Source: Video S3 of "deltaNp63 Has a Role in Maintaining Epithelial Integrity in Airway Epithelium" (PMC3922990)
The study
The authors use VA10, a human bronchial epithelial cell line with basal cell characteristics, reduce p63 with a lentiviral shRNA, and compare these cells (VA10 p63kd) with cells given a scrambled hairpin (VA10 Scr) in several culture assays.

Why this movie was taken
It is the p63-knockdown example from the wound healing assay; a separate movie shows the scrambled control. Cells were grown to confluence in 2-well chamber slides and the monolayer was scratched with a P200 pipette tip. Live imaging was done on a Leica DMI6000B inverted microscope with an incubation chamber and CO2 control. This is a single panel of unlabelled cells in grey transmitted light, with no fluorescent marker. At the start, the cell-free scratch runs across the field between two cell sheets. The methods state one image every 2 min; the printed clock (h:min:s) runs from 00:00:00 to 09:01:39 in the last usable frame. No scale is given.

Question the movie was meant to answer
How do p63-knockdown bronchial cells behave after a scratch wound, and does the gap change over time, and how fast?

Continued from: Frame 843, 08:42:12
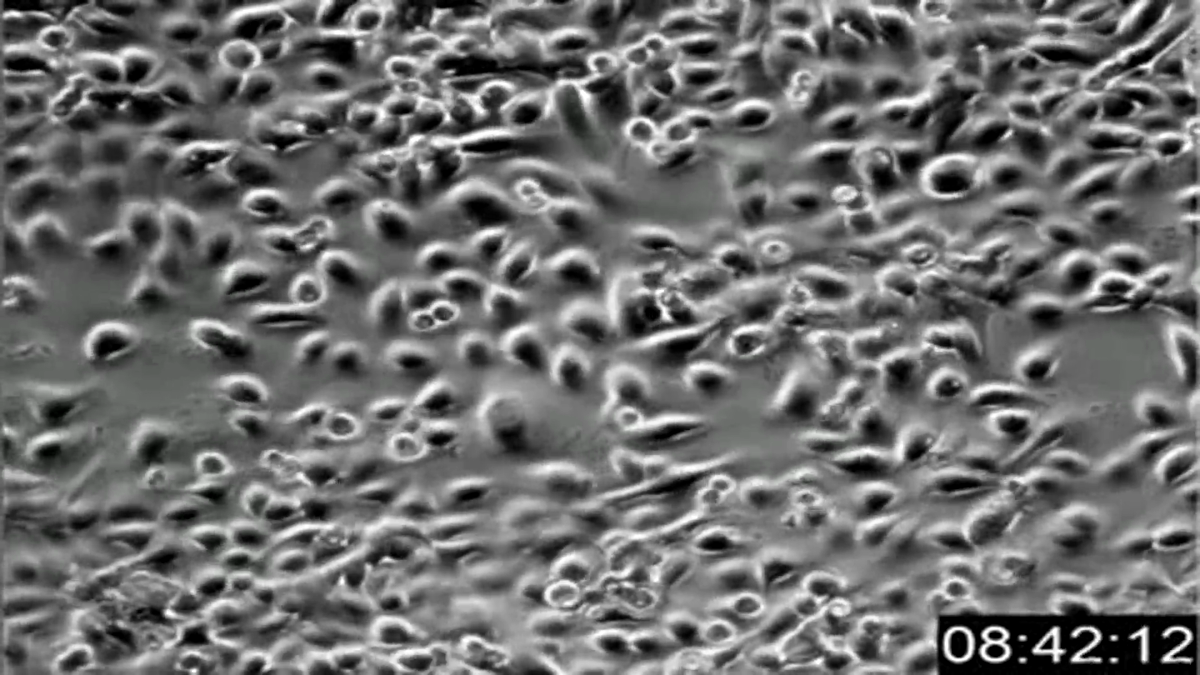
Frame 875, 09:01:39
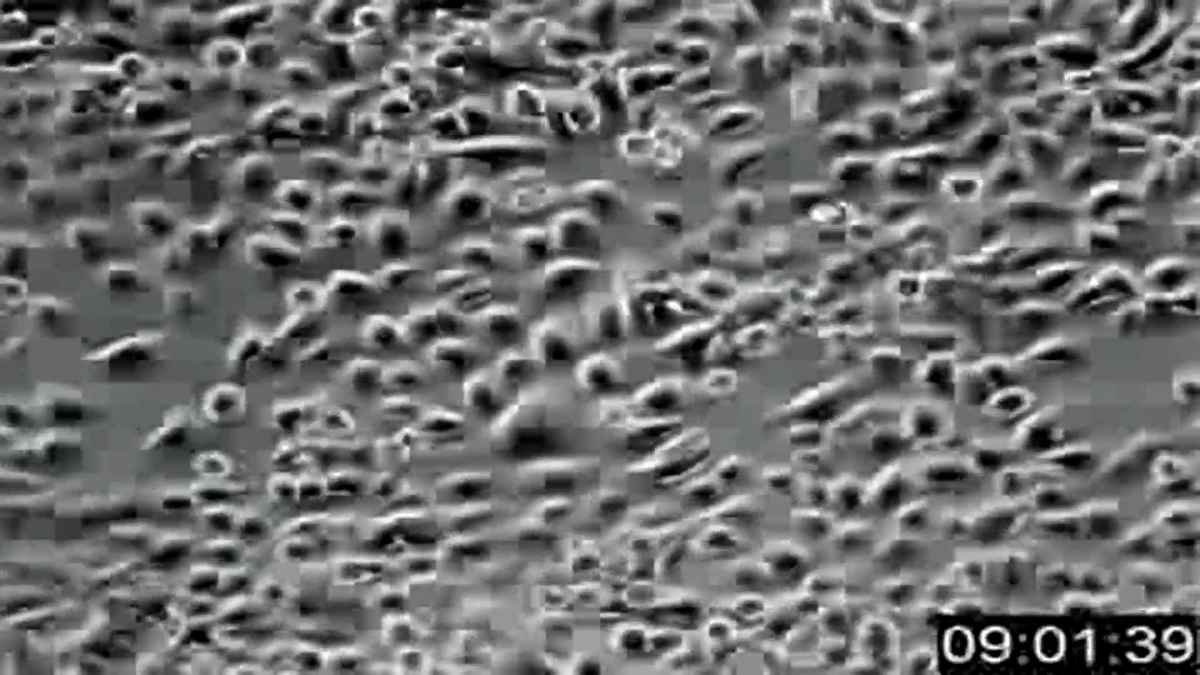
After nine hours the knockdown cells have crossed the wound but not sealed it, and this last stretch adds only small local gains. At the widened bare patch, the oval cell on its inner rim stretched along the wound by about 8 h 51 min and crept slightly inward, while a cell on its far side moved out of view and left substrate exposed. Toward the other end, a round cell lengthened into a spindle and another turned obliquely into the gap, yet bare substrate persists between them.

The touching pair near the pocket lost its bright, rounded look, as daughters do when they re-spread; a cell beside the bare patch rounded by about 8 h 48 min without dividing. Heavy compression in the final image hides fine contacts.

Overall, the cells can crawl and probably divide. The bare area shrank by about 9% of its starting value per hour for the first two and a half hours, by 12–14% per hour until about 7 h 30 min, and then much more slowly, with about 7% left. Weak cohesion and unstable polarity probably limit sealing; whether p63 loss slowed closure requires the scrambled control.

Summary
Bronchial cells with reduced p63 cross a scratch by crawling onto bare substrate, but here they do so mostly as loosely coupled individuals. At 0:00 the gap spanned nearly two-thirds of the field, between a ragged margin and a smooth, perhaps taut or folded rim. Cells began leaving the ragged margin within the first hour, while the smooth rim advanced mainly as it broke up into separate spindles. By 3 h 14 min, bare spaces lay behind the front cells, so followers were not drawn along in step. Many cells repeatedly stretched, rounded and turned along the wound, suggesting short-lived fronts and adhesions. Contacts formed, and some pairs travelled together, but several parted. By 6 h 34 min the fronts nearly met in the narrowest region. Scattered divisions are visible from about 2 h 55 min onward, with several between 8 h 22 min and 8 h 42 min. At 9 h 01 min scattered cells crossed much of the wound, with open patches remaining.

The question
The gap clearly closes, but incompletely. About 32% of the original bare area was covered by 3 h 14 min, 57% by 5 h 03 min, 77% by 6 h 34 min and 93% by 8 h 42 min, with a slow start, a peak near 14% per hour between about 2 h 30 min and 5 h 30 min, and little gain after 7 h 30 min. The study's scrambled example behaves differently: half its gap is gone by 1 h 31 min and nearly all by about 4 h, as rows of touching cells with small protruding clusters. Its gap started about a third narrower, so percentages favour it, but its bare width also shrank about 2 to 2.5 times faster over the first hour and a half, and about 1.5 times faster than the knockdown's best stretch, assuming equal magnification. Its sheet was also somewhat denser. The pair of movies therefore fits slower, less cohesive closure after p63 loss, but one example of each cannot establish the cause. Without a scale, absolute speed is unknown.

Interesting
First, bridging and sealing were separate. Links stretched and parted, one strand at about 8 h 10 min, but its halves drew apart gradually without visible recoil, so weak junctions, loss of grip or independent crawling could each be responsible. In a review of other epithelia and tumours, ΔNp63α raises cell–cell and cell–matrix adhesion genes, and its loss favours motility genes [PMC5356785]; in one breast cancer line, however, ΔNp63α reduced adhesion [PMC5057421]. I am confident of the loose movement but only moderately of its cause; live cadherin imaging, junction laser cuts and traction measurements in both lines would test it.

Second, cells often elongated and slid along the wound. Poor front–rear polarity could explain this, but so could matrix tracks left by the pipette tip, since residue lay in streaks along the scratch. Motility also varied between neighbours: one isolated spindle kept its place for over five hours until the sheet reached it, while another cell passed it and moved outward. I am unsure of the cause; tracking cells in barrier-removal gaps on undamaged matrix would separate them.

Third, rounding had several meanings. Some cells rounded and re-spread without dividing, probably after losing grip. Others divided after staying round for roughly half an hour, and the products of some, such as the cell that pinched at about 6 h 57 min, flattened as separate cells. One bright body stayed round within a large flat cell from at least 3 h 36 min to 7 h 24 min, more like an engulfed or adherent cell than mitosis. Reduced p63 has thus not stopped the cycle, though whether it slows it is unknown. Histone and focal-adhesion reporters would distinguish these states, and blocking division would show its contribution to closure.

